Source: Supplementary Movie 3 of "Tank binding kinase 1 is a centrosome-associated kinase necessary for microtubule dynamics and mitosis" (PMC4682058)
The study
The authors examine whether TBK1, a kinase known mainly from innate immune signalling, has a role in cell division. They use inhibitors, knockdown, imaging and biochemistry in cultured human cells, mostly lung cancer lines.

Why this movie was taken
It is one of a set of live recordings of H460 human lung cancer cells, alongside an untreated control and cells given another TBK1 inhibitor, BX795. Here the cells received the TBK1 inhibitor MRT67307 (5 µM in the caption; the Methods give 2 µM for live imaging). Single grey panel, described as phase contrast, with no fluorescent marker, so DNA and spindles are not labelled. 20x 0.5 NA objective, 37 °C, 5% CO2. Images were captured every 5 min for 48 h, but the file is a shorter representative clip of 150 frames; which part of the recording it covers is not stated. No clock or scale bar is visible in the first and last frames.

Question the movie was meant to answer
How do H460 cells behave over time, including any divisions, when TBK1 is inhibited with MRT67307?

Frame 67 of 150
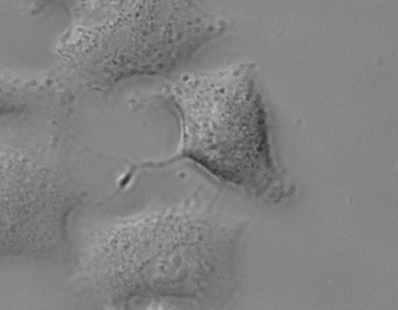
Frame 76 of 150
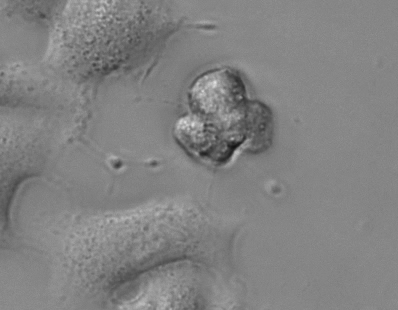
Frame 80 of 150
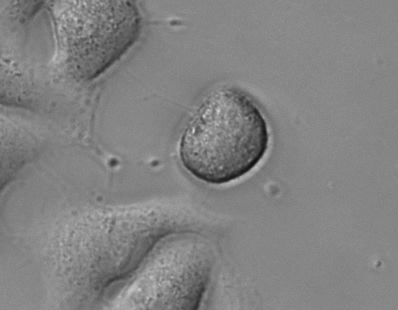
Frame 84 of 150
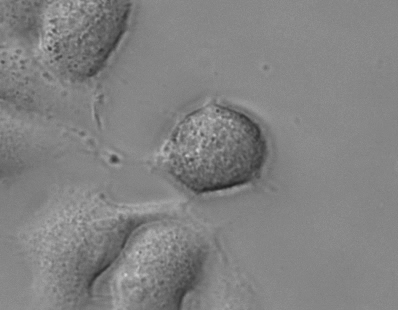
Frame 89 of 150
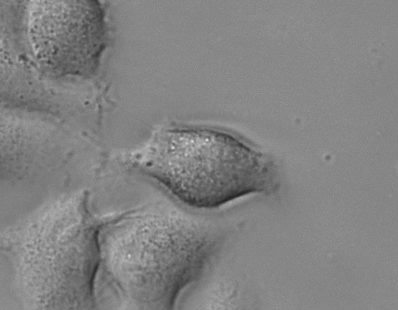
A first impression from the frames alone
Four comparable lobes suggest a tetrapolar state, perhaps inherited from an earlier failed division. Seen: the lobes at 77 are of broadly similar size, meet in a cross or rosette, and seem to sit at different heights, since one is less sharply focused at 76. Established: cells with four spindle poles can cleave between several pole pairs, and a failed cytokinesis doubles the centrosome number. Inference: the cell may already have been tetraploid with four centrosomes, so the visible failure could be a second-round consequence and not the primary drug effect. Pole fragmentation within this mitosis is the rival. The clip's place in the 48 h recording is not stated, so its earlier history is unknown.

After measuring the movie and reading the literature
Four-way cell division that starts, then collapses
One drug-treated lung cancer cell pinched into four lobes at once and then merged back into one cell, probably because it had four spindle poles, but the film shows neither the poles nor where any extra ones came from.

What could not be tested comes first: poles, DNA content and lineage. The movie has no marker, the cell is already in interphase at frame 1, and its nuclei cannot be counted. The inherited-tetraploidy idea therefore remains inference.

What is seen is clear. In the one mitosis fully in view, the cell rounds up at frames 70-72, stays smooth to 75, and at 76-77 is furrowed into four lobes. By 80 it is one round cell again and later spreads as one. The lobes differ up to 1.6-fold in projected area, the smallest being partly hidden, and sit 82-98 degrees apart. No frame is repeated and there is no jump.

Multi-lobed cleavage also occurs in 4 of 5 BX795-treated H460 mitoses followed, two with four lobes and two resolving to three bodies; the fifth divides in two. It occurs in 0 of 4 control mitoses. Complete collapse within four frames was seen only in the MRT67307 cell. The one dying BX795 cell shows small irregular protrusions, unlike these lobes. Furrows between extra spindle poles are the best reading, about 85%; the paper's fixed BX795-treated H460 include one with four foci around a cross-shaped plate.

Where extra poles came from is close to open: about 47% inherited, 38% formed in this cycle. For inheritance, BX795 raises the 4n+ fraction of H460 from 1.05% to 17.1%. Two tubulin foci were seen near entry in 4 of 5 inhibitor-treated HeLa cells, and none of the five cleaved four ways. For the rival, MRT67307 disturbs NuMA at the poles. Size does not help: one control cell is nearly as large as this one, BX795 multi-lobed cells overlap controls, the largest outline belongs to a cell that divided in two, and one four-lobed BX795 cell has nearly the volume of a control pair.

The source paper says inhibited cells do not pass metaphase and that some revert from mitosis. These H460 cells begin cleavage, which fits that wording poorly. The proposed origin is already there: extra centrosomes at least partly from failed division. Images of Supplementary Figs 5, 7 and 8 were not viewed, only their legends. The nearest paper opened, PMC10702366, reports multipolar cytokinesis in TBK1-knockout HeLa; PMC6721694 shows failed cytokinesis leading to multipolar division live. What is left is one live example of a known kind. Deciding its origin needs the full 48 h recording, or centrin counts in first divisions after drug addition.

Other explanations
1. Poles split or overduplicated in this cycle, about 38%. For: Fig. 4f shows abnormal NuMA localization at spindle poles with MRT67307; Supplementary Fig. 5 reports centrosome gain in 22% of BX795-treated U2OS, which the authors say may instead be incomplete division. Against: 0 of 5 HeLa cells followed became four-lobed, though focus is poor, later pole number is unreadable and the line differs. 
2. Blebbing without pole-directed furrows, about 13%. For: lobes are unequal (1.62-fold), vanish in 15-20 min, and no midbody is seen. Against: spacing near 90 degrees, large lobes, one-interval onset, and BX795 bodies that persist as separate round bodies for 10 or more frames in 2 cells. The one dying BX795 cell shows many small irregular protrusions instead. 
3. Overlapping neighbours or a splice, under 2%: continuous frames and a single parent outline. 
4. Off-target kinase effect rather than TBK1: untested here, and compatible with any of these. PMC10702366 considers off-target effects of MRT67307 on Aurora and PAK substrates.

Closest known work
Nearest: PMC10702366 (passages opened). TBK1 and NAP1 knockout HeLa cells show more multipolar cytokinesis, unequal cytokinesis and bi/multinucleate cells. Same: loss of TBK1 activity with multipolar cytokinesis. Differs: fixed-cell counts, knockout, HeLa. 
PMC4682058 (source, passages opened): same drugs and line, extra centrosomes attributed partly to failed division. 
PMC6721694 (passages opened): live imaging; heat-stressed MGC-803 cells made polyploid by failed cytokinesis divided multipolarly in 63.6% of cases; cites 97% of binuclear HeLa cells forming stable tri- or tetrapolar spindles. Same: the inherited route. Differs: heat, other lines. 
PMC4891019 and PMC3208627 (abstracts only): cytokinesis regression with multipolar mitosis; multipolar mitosis in tetraploid cells with altered p53. 
Left as new: only a live view of one four-way cleavage collapsing to one cell under MRT67307 in H460, an instance of a known kind.

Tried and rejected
Nucleus counting before and after mitosis: not resolvable. Tracing to an earlier division: the clip starts in interphase. Size as a ploidy test: did not separate the groups; ranges overlap and the one BX795 cell that divided in two has the largest outline. Common scale: spectral fall-off is similar across the three H460 clips but does not prove equal magnification. Splice or repeated frames: none. HeLa fluorescence as a test of pole splitting: two foci near entry in 4 of 5 cells, later pole number unreadable. Search for TBK1-inhibitor multipolar division: the source paper and less related papers.

